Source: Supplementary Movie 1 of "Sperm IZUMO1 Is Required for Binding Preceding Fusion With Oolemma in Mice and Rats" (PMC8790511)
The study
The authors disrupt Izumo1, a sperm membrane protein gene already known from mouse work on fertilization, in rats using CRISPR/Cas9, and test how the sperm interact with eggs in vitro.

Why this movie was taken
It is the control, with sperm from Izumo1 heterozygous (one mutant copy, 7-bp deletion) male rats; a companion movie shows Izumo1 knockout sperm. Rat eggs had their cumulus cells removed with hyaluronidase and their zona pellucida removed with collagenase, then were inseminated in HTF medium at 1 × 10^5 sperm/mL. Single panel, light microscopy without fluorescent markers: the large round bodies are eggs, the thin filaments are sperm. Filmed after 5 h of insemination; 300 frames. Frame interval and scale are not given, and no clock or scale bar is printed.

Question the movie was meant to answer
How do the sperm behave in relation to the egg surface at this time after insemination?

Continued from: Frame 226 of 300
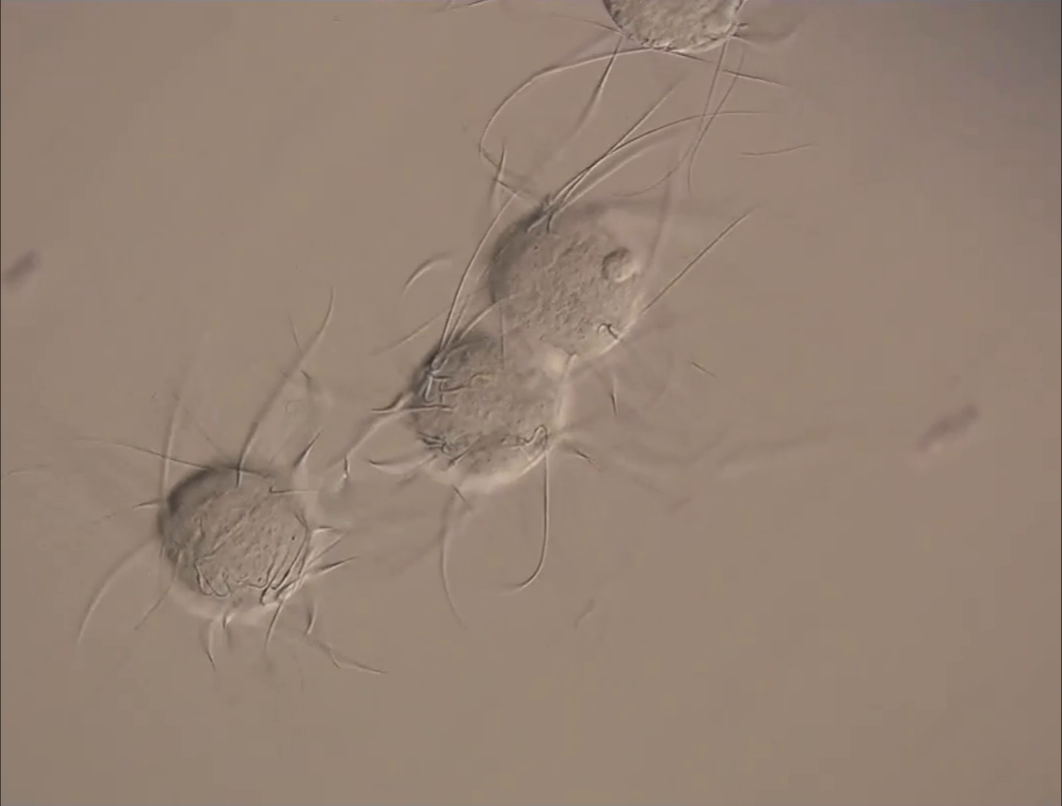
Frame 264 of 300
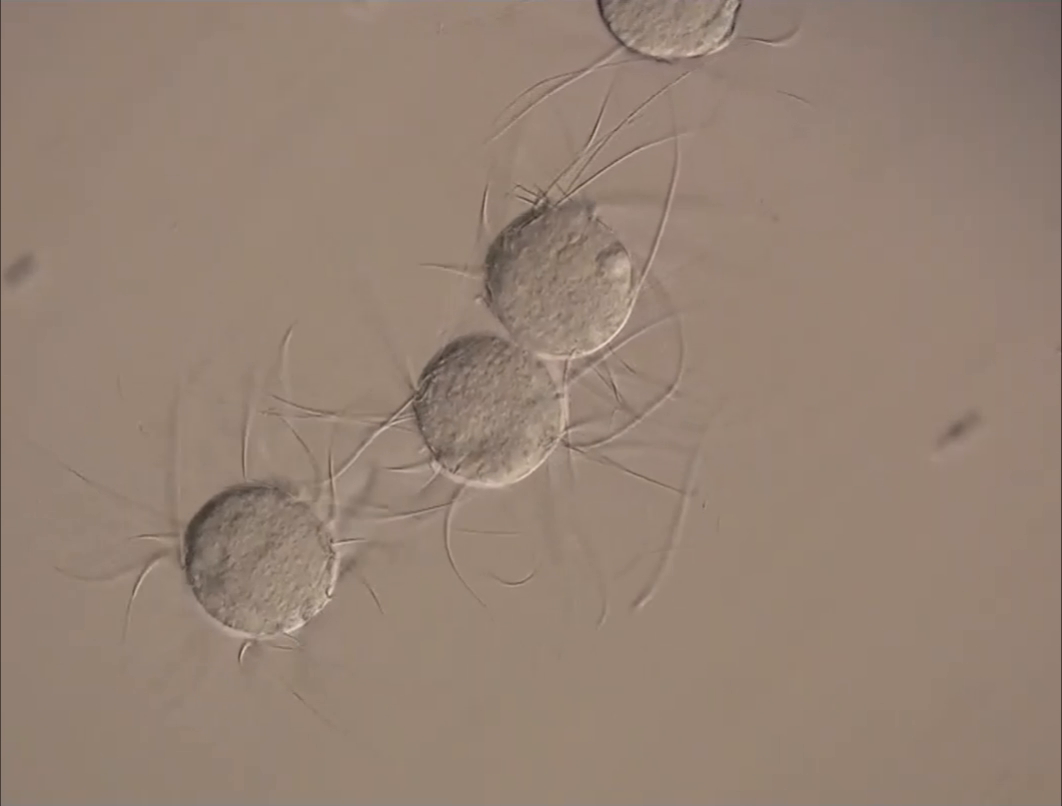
The eggs keep their sperm coats while the tails go on working. The curved outlines crowding the lower faces of the isolated egg and the pair's lower egg disappear together, early in the interval, as refocusing sharpens the egg rims, so they probably left the focal plane rather than detached. Tails around all the margins remain rooted.

Activity still differs between sperm. Tails on the isolated egg's upper margin keep swinging, while the hook tip below the pair holds its place even as its shaft blurs, as expected of a quiet, attached sperm. Several tails from the lower egg's facing margin converge into a persistent strand reaching toward the isolated egg's tails. Such contact could couple the eggs mechanically, though no pulling is shown. The isolated egg shifts about a fifth of its diameter, only partly toward the pair.

The free sperm swims among the outer tips of the pair's bound tails, then veers past the lower egg, travelling about one egg diameter. Its head stays most of a diameter from the membrane, so it meets tails rather than the egg surface and is not captured. Proximity alone does not lead to binding. The pale body blurs with the refocusing, and fusion remains untested.

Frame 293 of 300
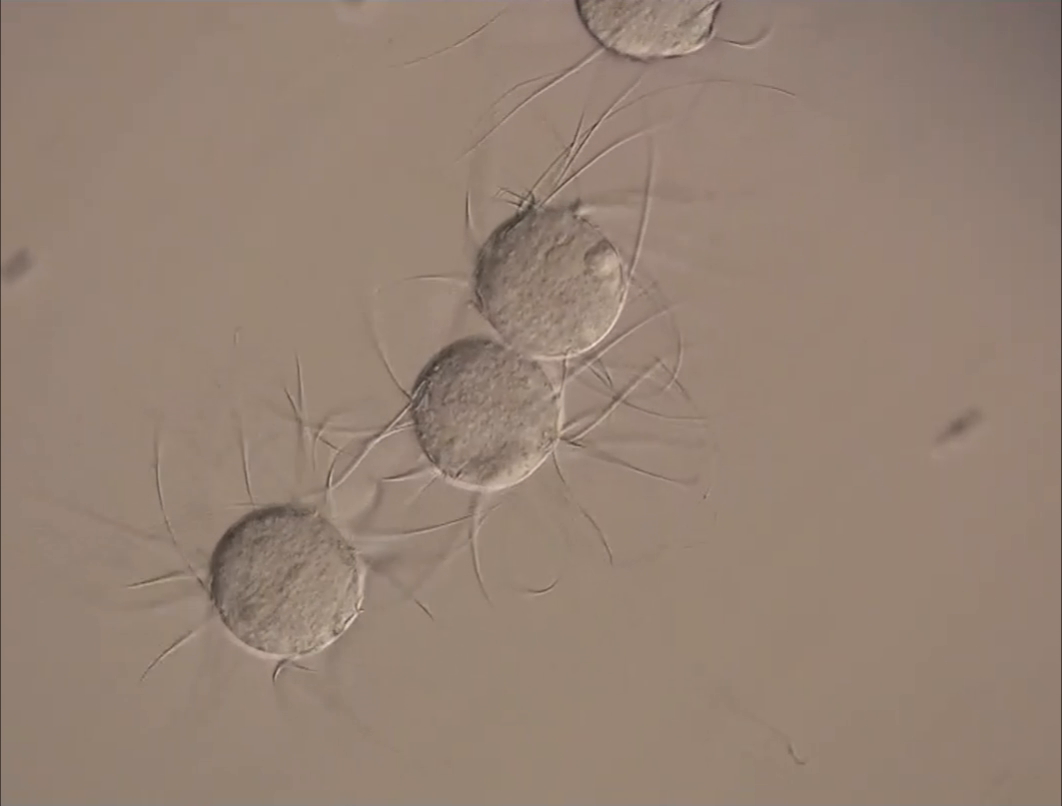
Adhesion still holds the sperm coats while the bound tails keep working, the behaviour this control has shown throughout. The flagellum beneath the pair's lower egg swings from bowed to nearly straight, bows again and straightens once more, with its base staying at the margin. This fits repeated beating about an anchored head, though overlapping tails may add to it. A tail on the pair's upper egg also sweeps into new arcs.

The isolated egg moves about a fifth of its diameter, mostly sideways to the pair. It also turns about 6° with its attached sperm, in the same sense as the pair, whose axis turns 4–5°, again suggesting unbalanced thrust or flow. The facing tails remain bundled.

The free sperm beyond the pair swims on, away from the eggs. It blurs as it leaves the focal plane, but a faint head can be followed until it sharpens again with a hooked outline about one and a half egg diameters farther on. It is probably the same passing sperm, not one that detached. The pale body sharpens without clear growth. The sperm show durable binding with continuing motility; fusion remains untested.

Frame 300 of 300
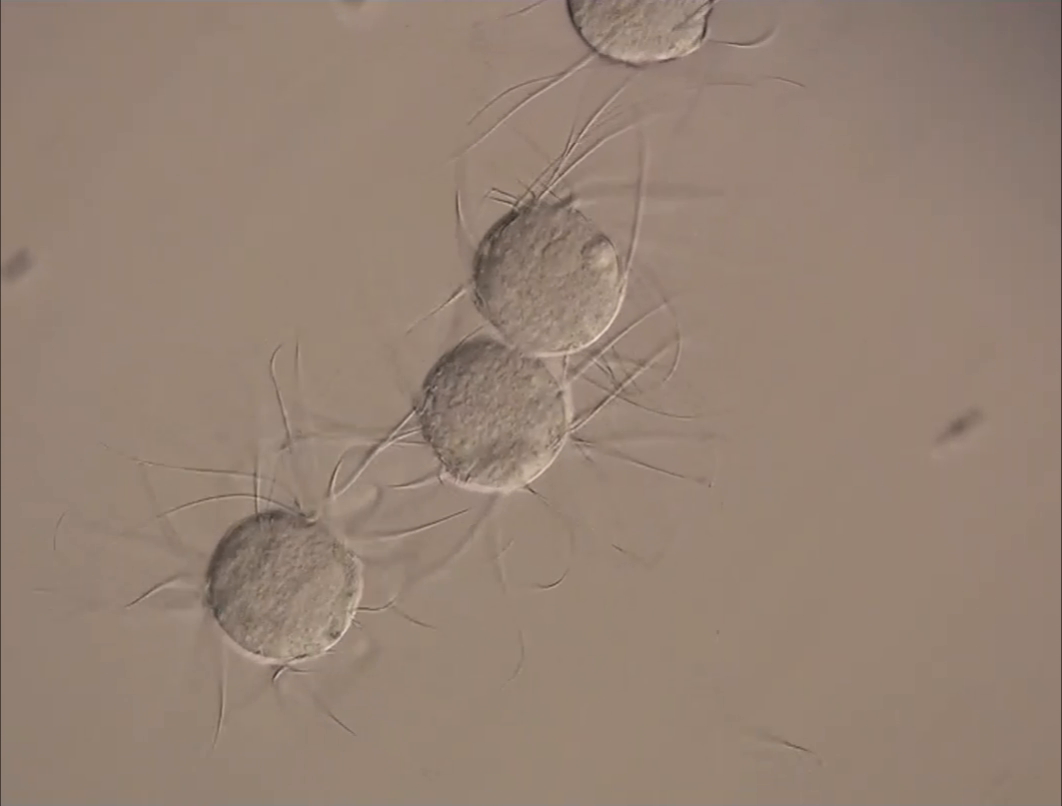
The bound sperm finish as they have behaved throughout, anchored but working. A tail on the flank of the pair's upper egg gives another clear example: it arches outward, points back toward the lower egg, arches again and swings back once more, always from the same patch of margin, repeating about every five frames. Tails on the isolated egg's upper margin also sweep across to its far side. Below the pair, the hook tip stays put and its shaft sharpens into a curve reaching the lower egg, consistent with a quiet attached sperm.

The pair's axis turns another degree or two, probably under uneven thrust or flow. The hooked free sperm swings its head widely from side to side but gains little ground over these few frames, so it remains motile away from the eggs.

Sperm from heterozygous males can thus remain held at the egg surface while motile. In early mouse work, IZUMO1-null sperm could also attach without fusing, whereas Izumo1-knockout rat sperm bind zona-free eggs poorly (PMC13482280), so the knockout comparison must show whether IZUMO1 explains this retention. Fusion remains untested.

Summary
Removing the zona lets sperm meet the egg plasma membrane directly. In mice, IZUMO1 on acrosome-reacted sperm binds egg JUNO before fusion; rat sperm from heterozygous males probably still carry some IZUMO1. Filming began 5 h after insemination, without a printed interval, so I give frame numbers.

Every egg already carried many sperm at frame 1. From frame 27, axonemal bending swept many flagella around persistent bases, and no attached sperm visibly detached. The clearest tail repeated its swing about every five frames. Frames 55 and 226 showed probable sperm heads and proximal tails over egg faces through refocusing, not demonstrable new binding. Quieter tails also stayed attached. Two free sperm swam progressively past the pair without attaching, one around frames 31–136 and another, probably a single cell, from about frame 160 to the end.

The touching pair turned by roughly 40° in one direction. The isolated egg swung round the pair in the same sense, moving almost one egg diameter in all, turning by roughly 30° itself and ending closer to the pair by about a third of a diameter. The group therefore turned as a loose cluster. No egg visibly lysed.

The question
Sperm from heterozygous males remain attached around the egg margins and probably over the faces, while many keep beating. Frames 1, 87, 174 and 300 show persistent sperm coats; frames 27, 136, 193 and 293–300 best show repeated bending about anchored bases. Frames 55 and 226 support binding over the faces, although focus limits individual heads.

The movie answers the behavioural question clearly for this short interval: binding is durable and compatible with continued motility. In the companion knockout movie the eggs are nearly bare, with only a few sperm touching them or swimming by, so this retention probably depends on IZUMO1. That agrees with later rat work in which Izumo1-knockout sperm bound zona-free eggs poorly, although mouse knockout sperm were reported to bind without fusing (PMC13482280). Fusion is not answered: neither motility nor stillness identifies it without a DNA or membrane marker.

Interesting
1. The cluster's turning accumulates in one direction (frames 1–300). Bound sperm may generate sustained torque, with crossing tails coupling the eggs. Dish flow is less likely but not excluded: in the companion knockout movie, seven eggs without clear sperm thrust moved less than a tenth of a diameter over the same number of frames, while two touched by active sperm moved about a fifth. The turn is certain, its cause is not, because the dishes differ. Comparing eggs with motile or immobilized bound sperm, alongside tracer beads, would separate them.

2. Attached sperm differ in tail activity (frames 87–300). Quiet sperm could be fused, energy-depleted or dying. In mice, the fertilizing sperm stops beating shortly before its membrane fuses (PMC4990900), but that does not identify these sperm. The difference is moderately certain because focus and overlap hide some tails. Eggs preloaded with a DNA dye that transfers on fusion, plus sperm viability staining and tail tracking, would test these states.

3. The pair's upper egg bears a pale, rounded body, visible as a pale patch from frame 1 and sharply outlined at frame 226, without clear growth. It could be a polar body, fertilization cone or damage-related bleb. Some nearly bare eggs in the knockout movie also carry protrusions, so such a body need not mean fusion. Its presence is likely, its identity unknown. DNA, actin and membrane staining could distinguish these, with uninseminated eggs as controls.

